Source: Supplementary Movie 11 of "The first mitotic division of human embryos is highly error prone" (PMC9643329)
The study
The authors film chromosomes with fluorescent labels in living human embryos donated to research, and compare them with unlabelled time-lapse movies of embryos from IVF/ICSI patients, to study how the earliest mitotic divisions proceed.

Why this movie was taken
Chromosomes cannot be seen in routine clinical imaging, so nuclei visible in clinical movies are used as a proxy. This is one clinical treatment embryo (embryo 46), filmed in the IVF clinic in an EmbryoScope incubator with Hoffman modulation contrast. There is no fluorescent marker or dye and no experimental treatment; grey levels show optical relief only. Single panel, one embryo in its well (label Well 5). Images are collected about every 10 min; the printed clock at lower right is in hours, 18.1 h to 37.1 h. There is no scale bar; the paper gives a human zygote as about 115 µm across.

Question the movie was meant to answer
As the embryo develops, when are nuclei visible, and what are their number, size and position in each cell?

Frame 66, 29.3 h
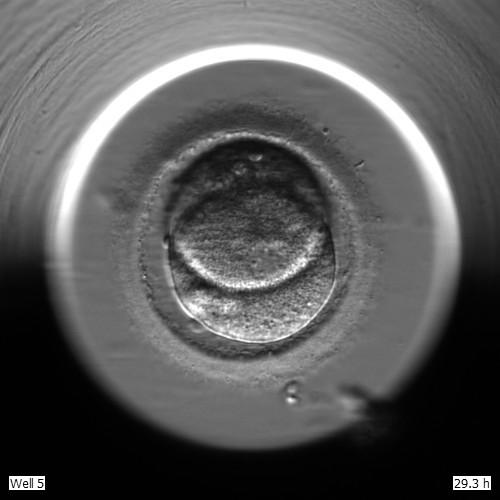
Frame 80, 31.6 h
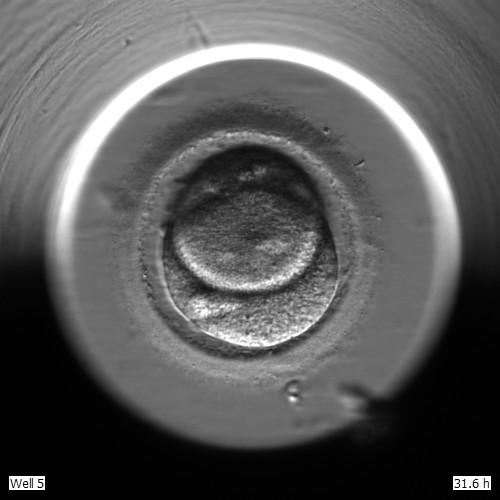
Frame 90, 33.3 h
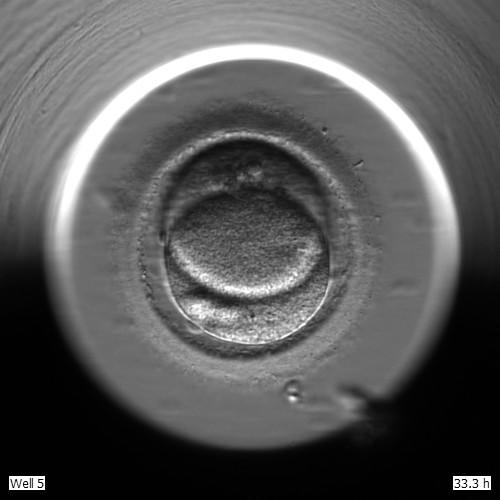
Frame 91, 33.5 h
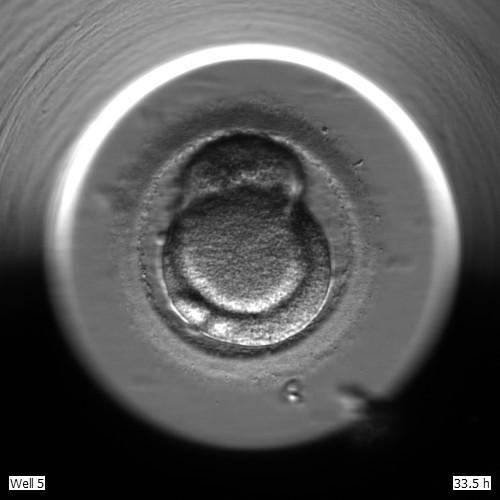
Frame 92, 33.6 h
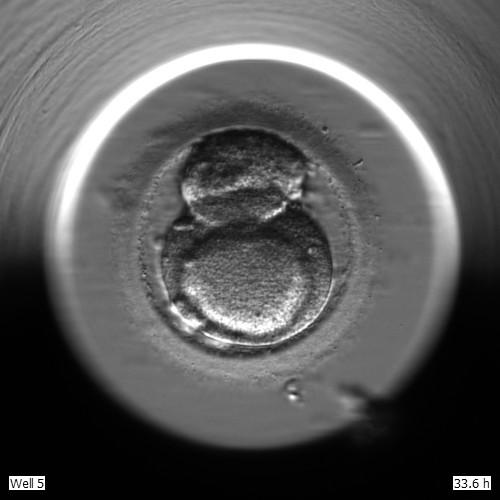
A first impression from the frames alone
The presumed micronucleus fades when the clump-free cell's nucleus disappears, so it may belong to that cell and not to the late-dividing partner. Seen: the large area in the clump-free cell is lost at 31.6-31.8 h, and the small patch fades from about 31.8 h. The 20 µm patch stays visible until about 33.0 h. Known: envelopes sharing one cytoplasm usually meet mitotic CDK1 at about the same time. Inference: the coincident loss puts the small nucleus in the clump-free cell. This contradicts the earlier guess that the delayed cell carries it, and weakens the idea that the micronucleus caused the delay. Early micronuclear rupture, or the small shift of the pair at 31.6 h taking the patch out of focus, could mimic this.

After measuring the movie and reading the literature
The small nucleus moves; it does not fade
In this one two-cell human embryo, a small nucleus-like body that seemed to vanish together with the first cell's nucleus had in fact slid towards a cell edge and stayed visible longer, so its fading is not evidence that it belongs to the earlier-dividing cell; which cell holds it remains unproven.

What could not be tested comes first. The movie has one focal plane and no DNA or membrane marker, and neither of the two other clinical movies opened offered a trackable small nucleus. So no measurement here shows which cell holds the small body.

The first reader saw three events in embryo 46: a large nucleus lost at about 31.7 h, a small patch fading with it, and a 20 µm patch lasting to about 33.0 h. The coincidence placed the small body in the early-dividing, clump-free cell.

Two of three events hold. The first nucleus loses its relief between frames 80 and 81, the second between frames 88 and 89, although a fixed box keeps a dark residue at frames 89-90. From each loss to a cleavage takes about 1.7-1.9 h, near the paper's 105 min from envelope breakdown to anaphase. That pairs the first nucleus with the early cell and the second with the late one.

The third event is an error of position. A box held still shows the fade; a box that follows the patch does not. A kymograph shows it gliding towards the rim, about 14 µm in an hour. In all nine frames from 80 to 88 it exceeds the same places at other times by 3 to 11 standard deviations, and it is gone at frame 89.

Several measurements limit this. Contrast dips at frame 79, and the dark lower edge weakens after frame 80. From frame 84 the patch lies on the bright rim, and control positions beside it reach half its signal. It declines from frame 85, so it may go up to three frames before the second nucleus. Lower-cell texture also falls at frame 89.

The reader's rule can be checked in this zygote, whose two pronuclei fade about half an hour apart. The rim-clear frames show the patch outlasting the first nucleus by no more than that; the full track gives about 1.3 h. On the full track the rule points to the later cell, at about 0.62. Because the movement begins as the early cell enters mitosis, a body carried inside that cell is not excluded.

The source paper shows the embryo as an example and pools sizes in Figure 6. I found no timing or cell assignment there. The nearest paper I opened, in rat, has micronuclei following the main nucleus's condensation cycle and an association with delay. What remains is one ordinary case. The proposed argument against a micronucleus-linked delay falls; no cause of the delay is shown.

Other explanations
1. First reader's ownership (S in the clump-free cell, envelope lost near N1, remnant persisting briefly): about 0.15. For: S accelerates as N1 is lost, its dark edge weakens after frame 80, contrast dips at 79. Against: tracked contrast recovers and lasts to frame 88; N1 leaves no comparable remnant.
2. S in the clump-free cell but late-disassembling, or a vacuole or organelle-poor patch carried to its cortex: about 0.15. For: timing and direction of movement; no DNA marker. Against: pronucleus-like relief and near-joint loss with N2.
3. Two bodies, one fading at 79-80 and another appearing lower: about 0.08. For: the dip at 79. Against: continuous kymograph track.
4. Not exclusive: a focus or position change at frames 88-89 hides S and N2 together, about 0.2. For: lower-cell texture drop, reshaping before cleavage. Against: overlap texture unchanged and N2 does not return at 90. It would weaken the S-N2 coincidence but not S's survival past N1.

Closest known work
Nearest paper opened: PMC3217984 (keyword passages), rat embryos: micronuclei condense in mitosis and decondense in interphase like the main nucleus, and are associated with delayed cleavage. Same: small nucleus in step with its main nucleus. Differs: fixed, DNA-stained, paternal cyclophosphamide. Left as new: only a single unlabelled human example of the timing.
PMC9643329 (source, opened): same embryo; no timing or cell assignment found.
PMC11199590 (keyword passages): DNA-labelled live human embryos, micronuclei from lagging chromosomes; no small-versus-main breakdown timing in the passages read.
PMC11805727 (keyword passages): micronucleation scored per cell in 2331 two-cell embryos; static classes.
PMC10875028 (review, keyword passages): micronuclear envelopes are fragile and rupture.
PMC6972754 (not opened, abstract only): mouse live imaging with micronuclei.
PMC4725495 (mouse, unilateral micronucleus inheritance): unavailable.

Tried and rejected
An unconstrained tracker of S ran into the bright rim after frame 84 and was discarded. A rim-limited version crashed. The first N2 tracker gave no output and was rerun smaller. The first noise control included the rim and was replaced by same-place-other-frame and side controls. Whether S crosses beneath the rim was looked for in frames 81-92 and cannot be decided. The clump is a poor cell marker: it lies outside the cells from about frame 99 and may be polar-body material (inference). My earlier draft relied on frames 80-83 without saying that their lag is no longer than the pronuclear lag; probabilities were lowered for this.

